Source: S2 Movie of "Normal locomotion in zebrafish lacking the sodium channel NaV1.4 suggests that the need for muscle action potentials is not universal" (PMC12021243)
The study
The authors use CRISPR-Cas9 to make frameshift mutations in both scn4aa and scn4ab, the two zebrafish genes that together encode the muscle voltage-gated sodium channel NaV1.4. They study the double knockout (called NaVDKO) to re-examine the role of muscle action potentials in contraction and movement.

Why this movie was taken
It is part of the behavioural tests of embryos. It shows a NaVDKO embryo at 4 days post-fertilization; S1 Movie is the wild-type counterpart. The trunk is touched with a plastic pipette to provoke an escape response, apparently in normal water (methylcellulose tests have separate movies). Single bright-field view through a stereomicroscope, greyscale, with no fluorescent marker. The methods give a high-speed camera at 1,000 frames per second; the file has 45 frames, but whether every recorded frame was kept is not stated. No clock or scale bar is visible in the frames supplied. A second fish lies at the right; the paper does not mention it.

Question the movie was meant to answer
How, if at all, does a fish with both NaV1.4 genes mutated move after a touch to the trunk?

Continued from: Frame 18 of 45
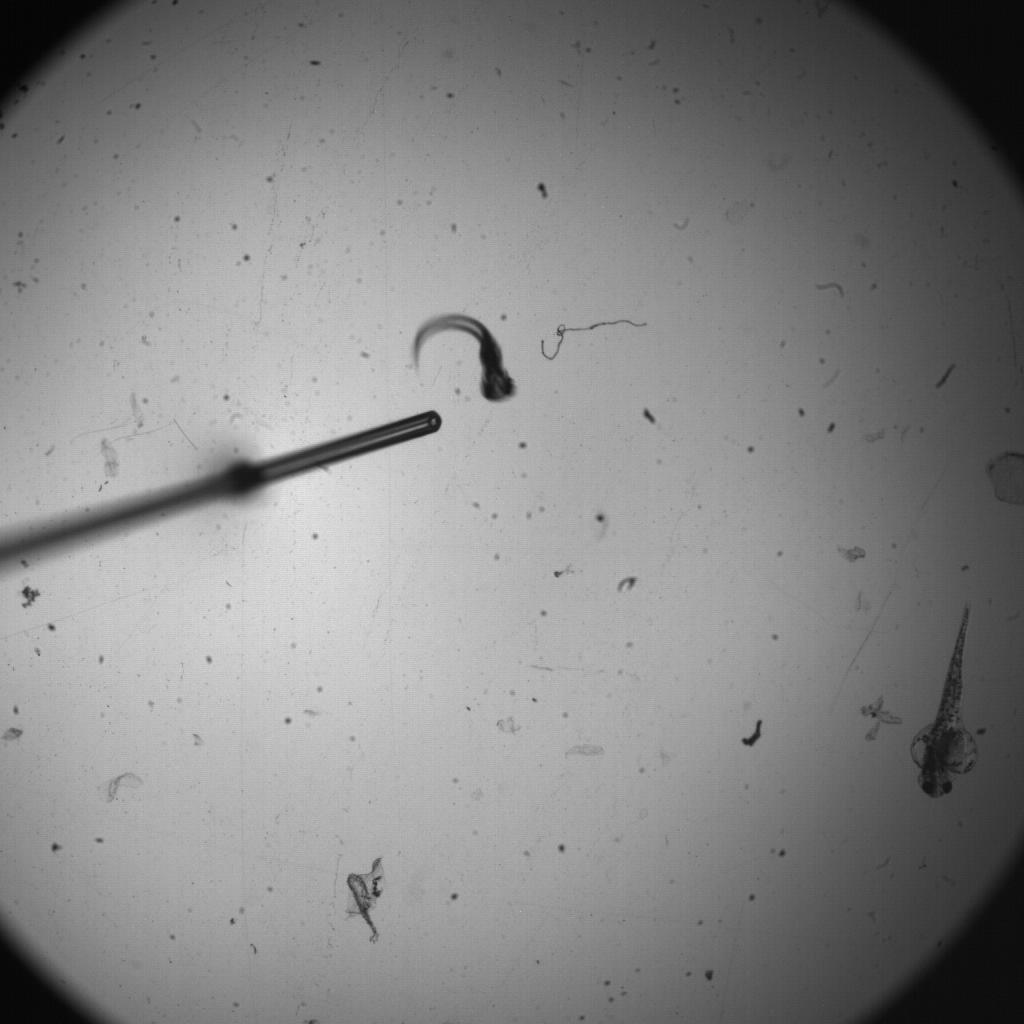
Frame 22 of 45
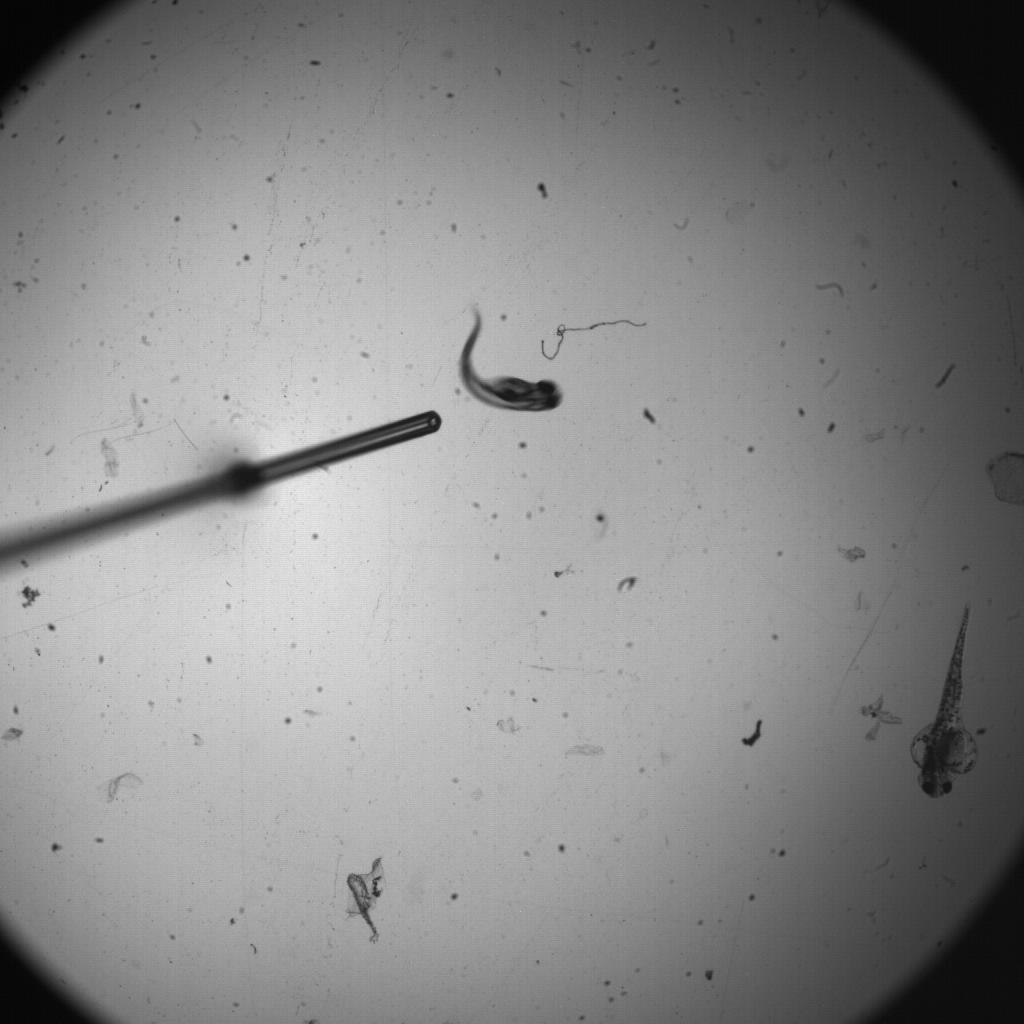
The mutant's muscle completes the reversal that began at frame 18: myotomes on the flank that made the opening C are shortening again, in a true third bend. The head turns away from the pipette side by nearly 80 degrees in all, fastest in the first two frames. The front trunk passes straight and becomes deeply concave on that flank, too far for recoil alone to be likely. The bend then moves into the mid-trunk, while the old touched-side curve shrinks tailward until only a slight remnant is left near the tail tip.

The larva also rolls partly onto its side: from about frame 20 the dark belly shows beside the trunk, toward the concave flank. Bend depth seen from above is therefore only a projection until it levels.

Fibres without NaV1.4 can therefore probably contract, relax and contract again within one escape, as repeated synaptic input and calcium release would allow. The alternation fits spinal swimming circuits following the initial escape command. The wave now yields clearer thrust: the front of the body advances by roughly a quarter to a third of a body length, and the tail is drawn along behind. Force relative to wild type remains unjudged.

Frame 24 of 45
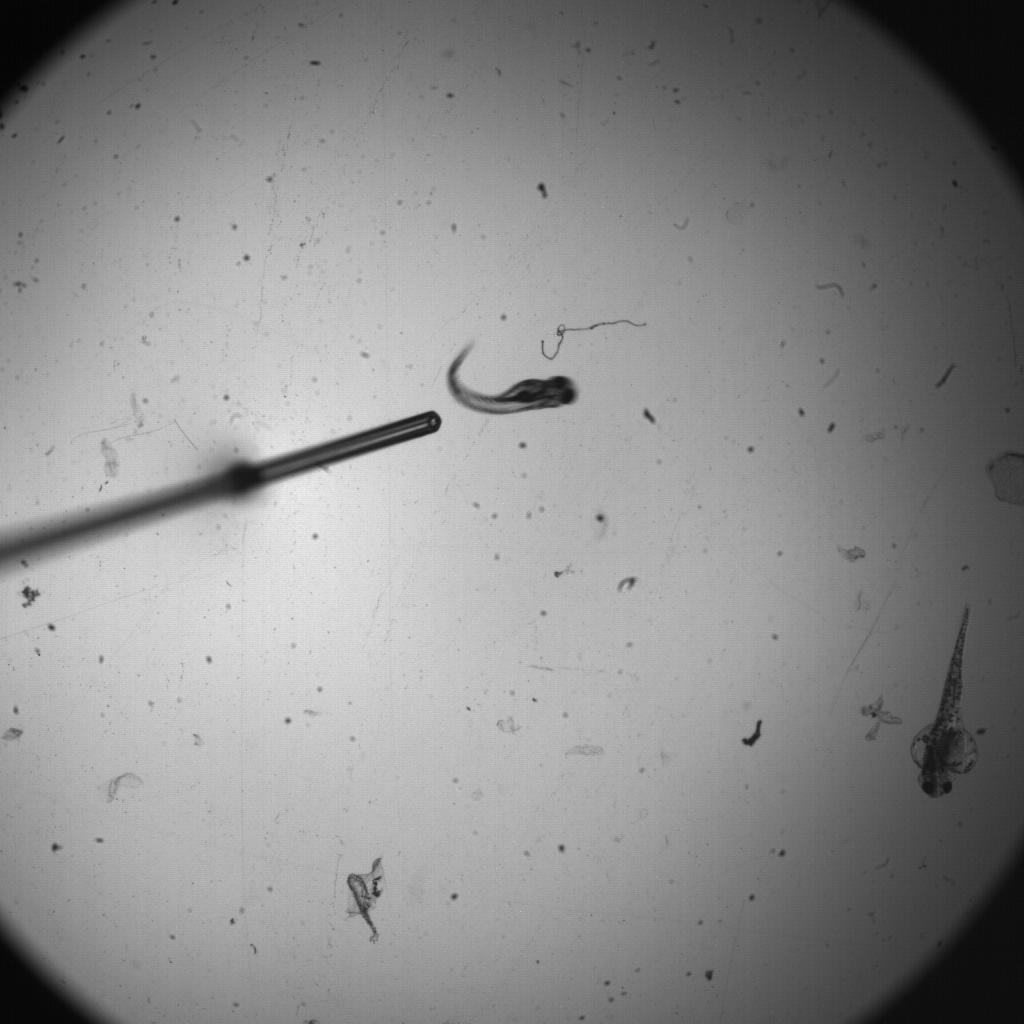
The mutant's third bend travels down into the tail, so the myotomes now pulling hardest are probably those of the rear trunk and tail on the flank that made the opening C. Over two frames the curve's peak moves from mid-trunk toward the tail. The last remnant of the old touched-side bend leaves the tail tip, which now hooks forward. The trunk behind the head straightens, probably because its fibres are already relaxing, and the head turns less than 10 degrees further in the same direction, almost stopping by frame 24. No fourth bend is clear yet.

The head advances by just under a tenth of a body length while the bend slips slightly backward in the water, toward the pipette tip, as expected of a wave that pushes water tailward. The tail was never hidden in this cycle, so the mutant clearly carries a bend along its whole body, although the larva is still rolled partly onto its side. Tail fibres without NaV1.4 therefore probably still release enough calcium when motor neurons reach them, although the stiff trunk and the water also help pass the bend on.

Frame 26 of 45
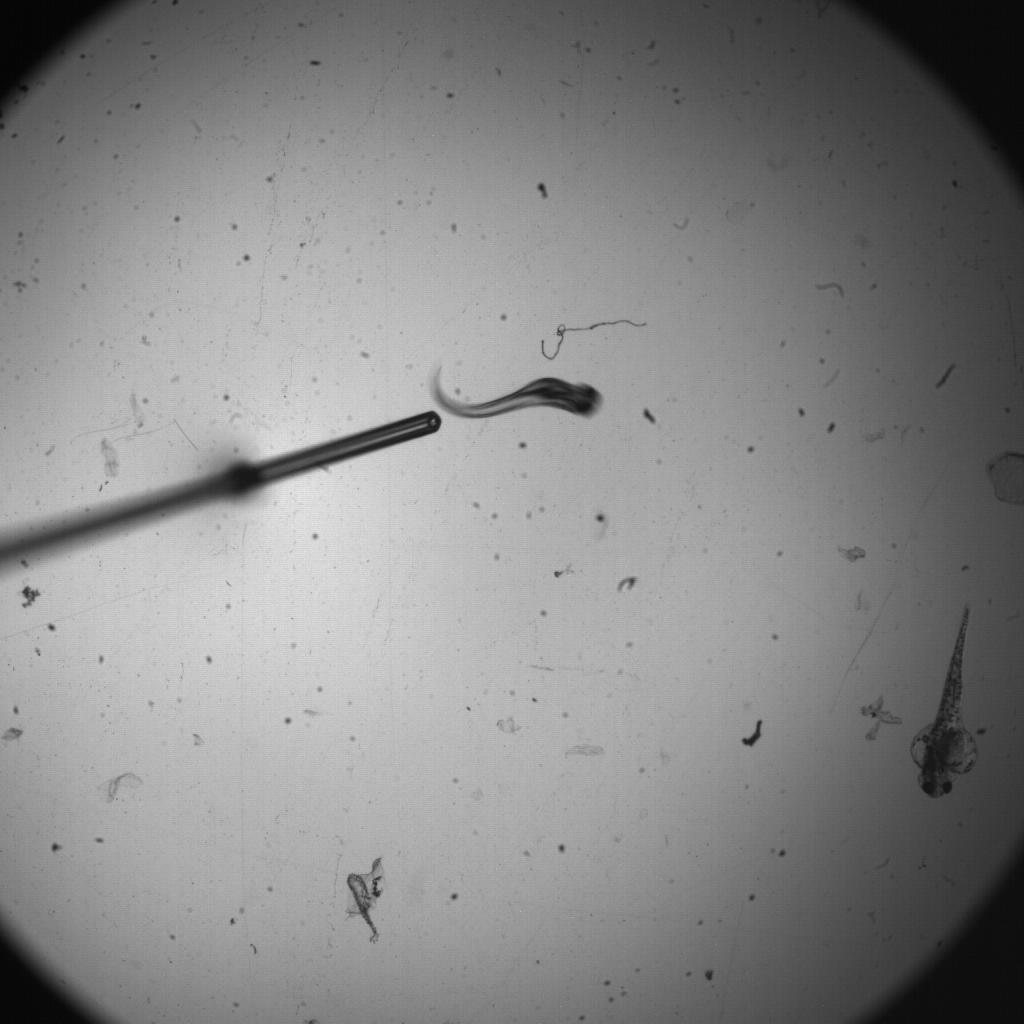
The mutant's muscle begins a fourth bend: myotomes behind the head on the touched flank are probably shortening again, while the third bend runs out through the tail. The head swings back by roughly 20 degrees, a little faster in the second frame than in the first. The front trunk arches toward the touched flank while the tail still hooks the other way, so the body forms an S. Recoil may help, but the front has already passed straight, which favours active contraction.

If this bend grows, the touched flank will have been recruited twice, as the opposite flank has been. Fibres without NaV1.4 would then be following repeated motor commands on both sides, probably through renewed synaptic depolarization and calcium release. The tail's curve shrinks tailward and slips backward as the head advances by roughly a tenth of a body length, so the wave continues to yield forward thrust.

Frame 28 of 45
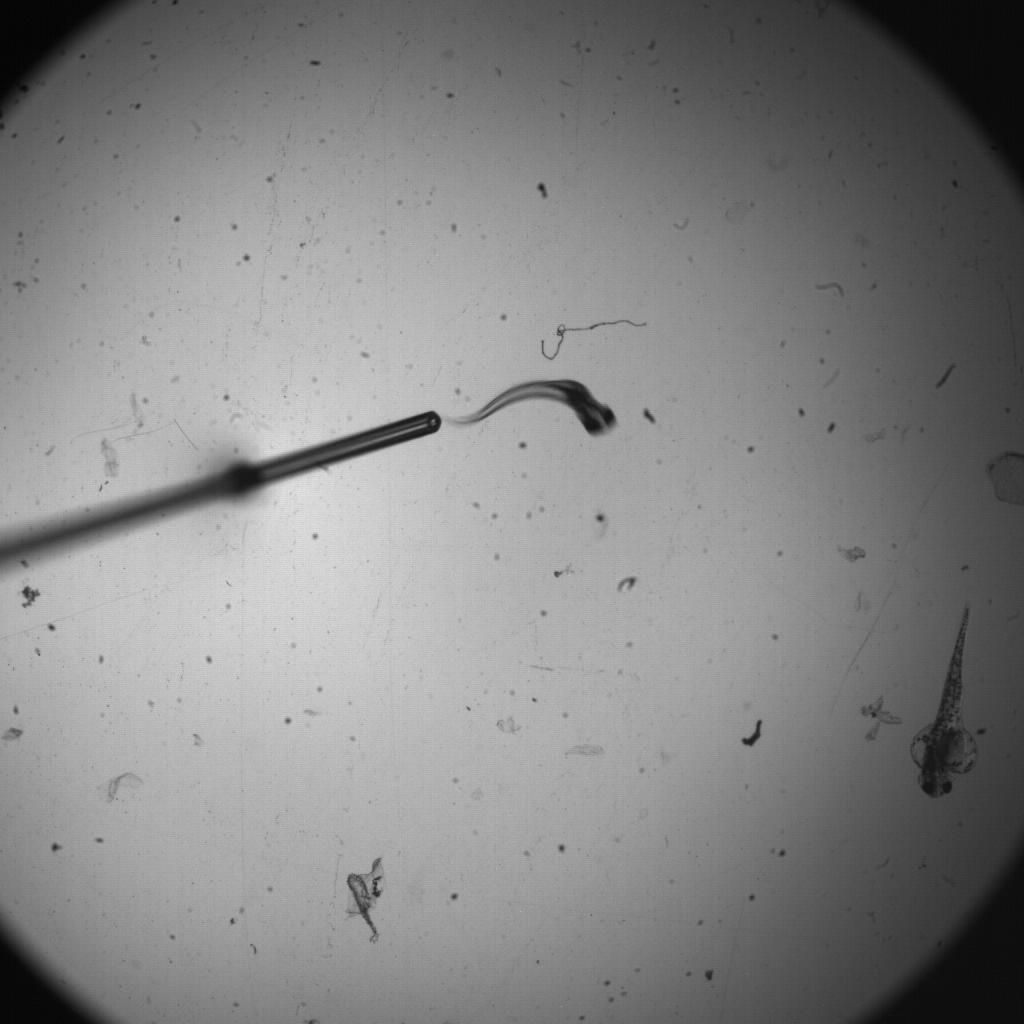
The mutant's touched-side myotomes keep shortening, turning the start seen at frame 26 into a true fourth bend. The head turns roughly another 35 to 40 degrees toward that flank, and the arch deepens and spreads from behind the head into the mid-trunk. Such growth past straight makes recoil alone unlikely. The old third bend shrinks to a slight curve near the tail tip, so the wave is again running tailward.

Each flank has now been recruited twice. Fibres without NaV1.4 can therefore probably follow a rhythmic motor command over two cycles, with calcium cleared and released again each time. No clear drop in bending is visible yet, though bend shape does not measure force.

The tail sweeps sideways by roughly a quarter of a body length, while the head advances by only about a tenth. The tail passes very close to the pipette tip, but this bend began at the front beforehand, so a new touch is not needed to explain it.

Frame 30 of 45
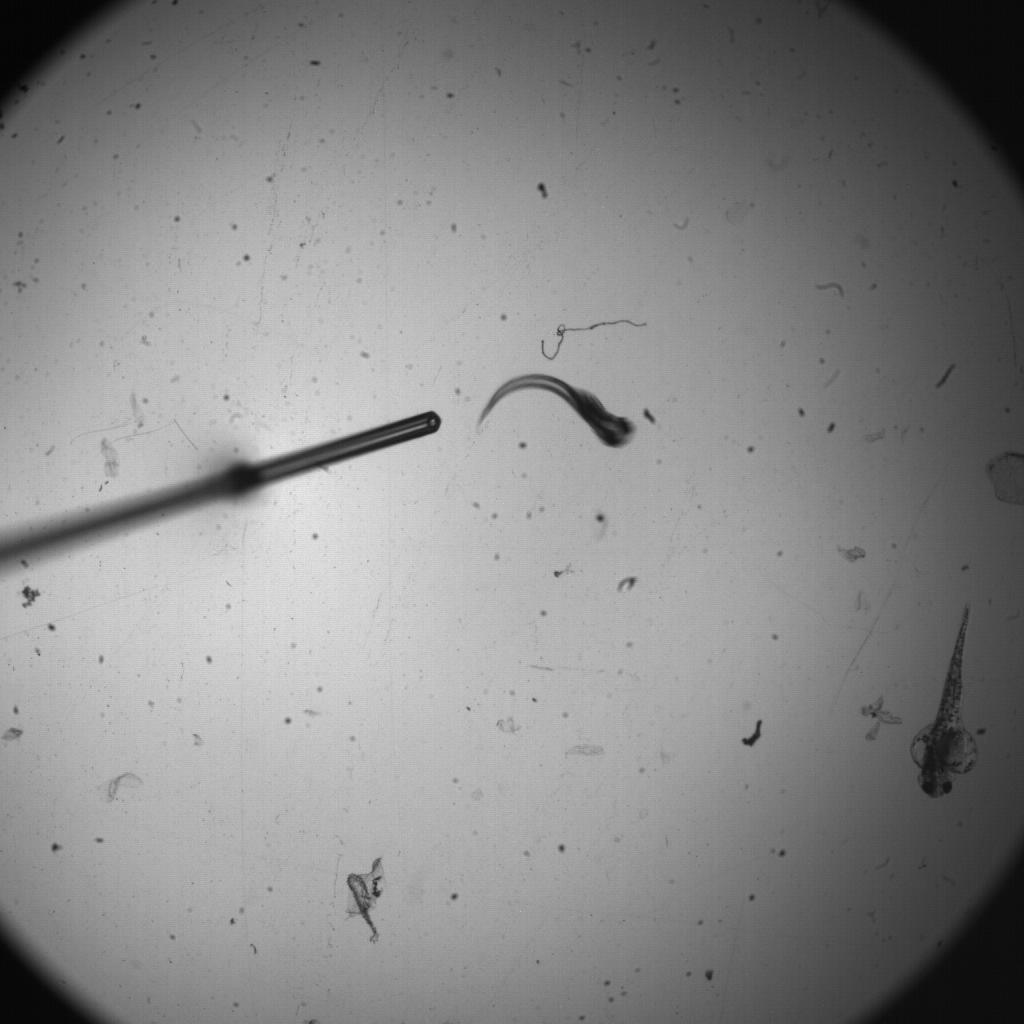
The mutant's fourth bend runs down into the tail, while the muscle just behind the head may be starting a fifth bend on the flank that made the opening C. The arch's peak moves from the front trunk into the rear trunk, and the last trace of the third bend leaves the tail tip by frame 30, when the whole tail curves toward the touched flank. The head nearly holds its course at frame 29, then swings back by roughly 10 to 15 degrees, and the front trunk straightens into a shallow S. So small a reversal could still be mostly recoil.

If it grows, the opening flank's fibres will have been recruited a third time without NaV1.4, with no obvious failure of the wave so far. The head advances by roughly a tenth of a body length and the tail is drawn clear of the pipette, so the later strokes probably come from continuing spinal rhythm, not renewed touch.

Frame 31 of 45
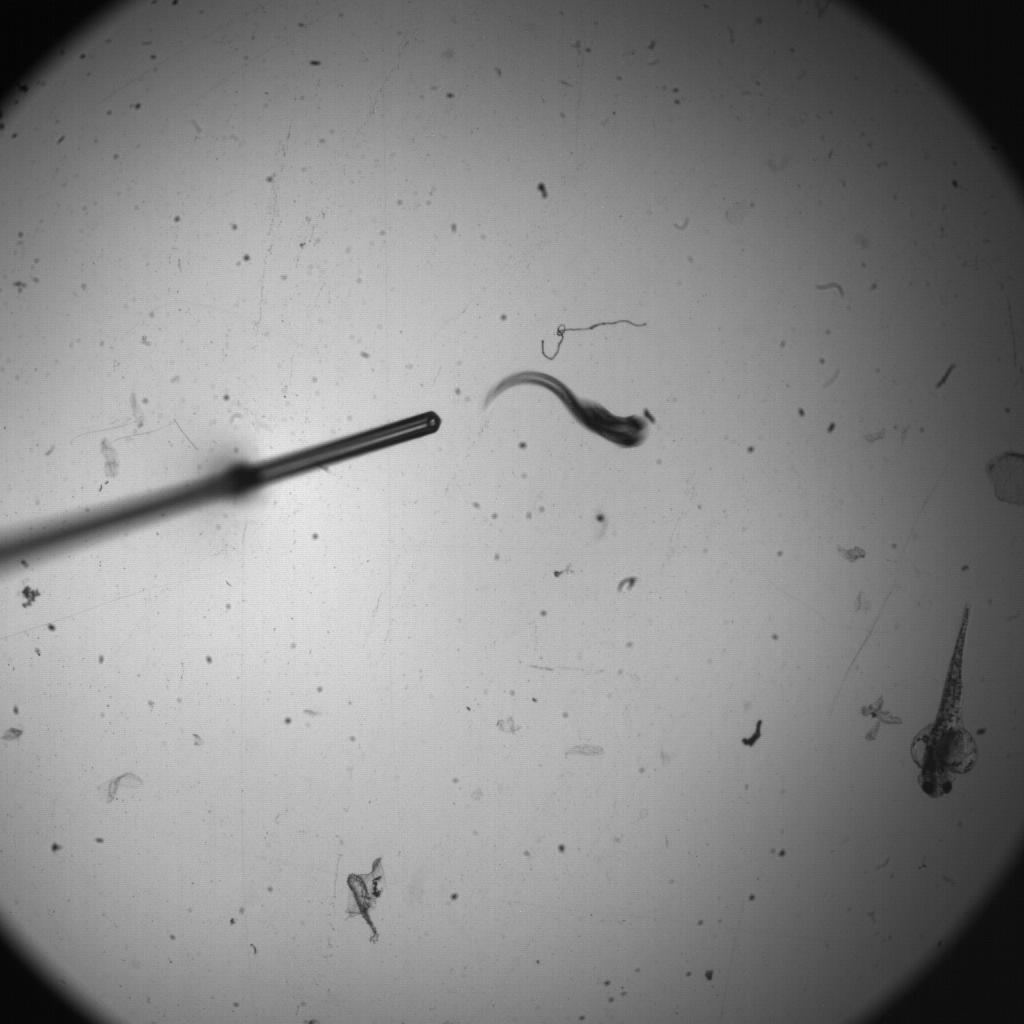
The mutant's muscle on the opening flank is now probably contracting for a third time, strengthening the case for the fifth bend suspected at frame 30. In this one frame the head turns roughly another 25 to 30 degrees away from the touched side. The region just behind it passes straight and becomes concave on the opening flank, which makes recoil alone less likely. The rear trunk and tail keep the fourth bend, so the body forms a clearer S, with the two flanks active at different levels as spinal swimming circuits would arrange.

The head advances by roughly a tenth of a body length while the crest of the fourth bend stays almost fixed in the water, so the body slides forward through its own curve. This suggests that the wave pushes with little slip. Fibres without NaV1.4 therefore probably still release and clear calcium in time for rhythmic thrust. The new bend is still shallow, so its final depth cannot be judged.

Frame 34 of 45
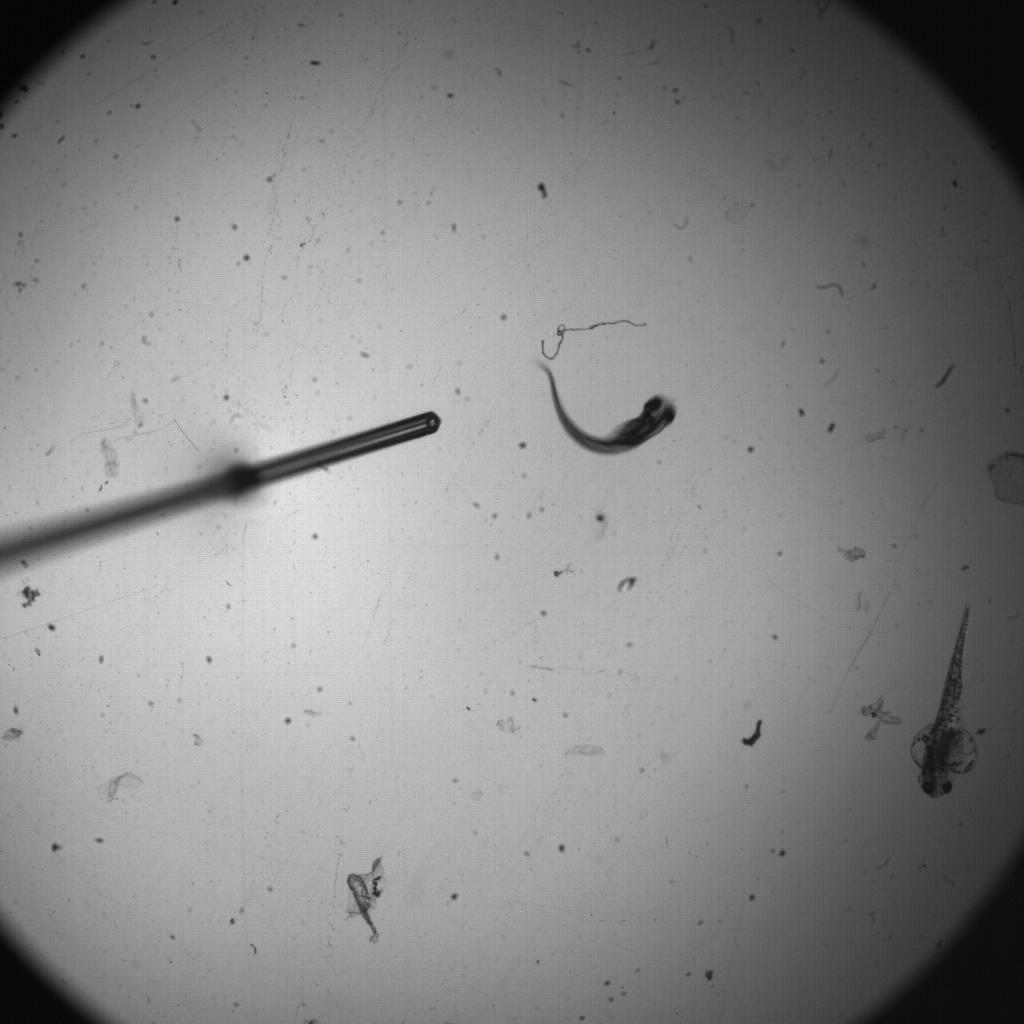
The mutant's opening-flank myotomes carry the fifth bend to a deep curve, so that flank has now contracted a third time. The head turns another 65 to 70 degrees away from the touched side, at a fairly steady rate. The concavity spreads from behind the head into the mid-trunk until most of the body forms a broad U, too far past straight for recoil alone to be likely. The fourth bend shrinks to a slight hook at the tail tip, its crest staying nearly fixed in the water while the tail is pulled forward by roughly a third of a body length.

This bend looks about as deep as the third, and the interval between their starts (about 12 frames) is no longer than between the first and third (about 14). Neither spinal rhythm nor muscle response shows obvious rundown. Synaptic depolarization probably still triggers enough calcium release on each cycle in fibres without NaV1.4, although peak force remains unmeasured.

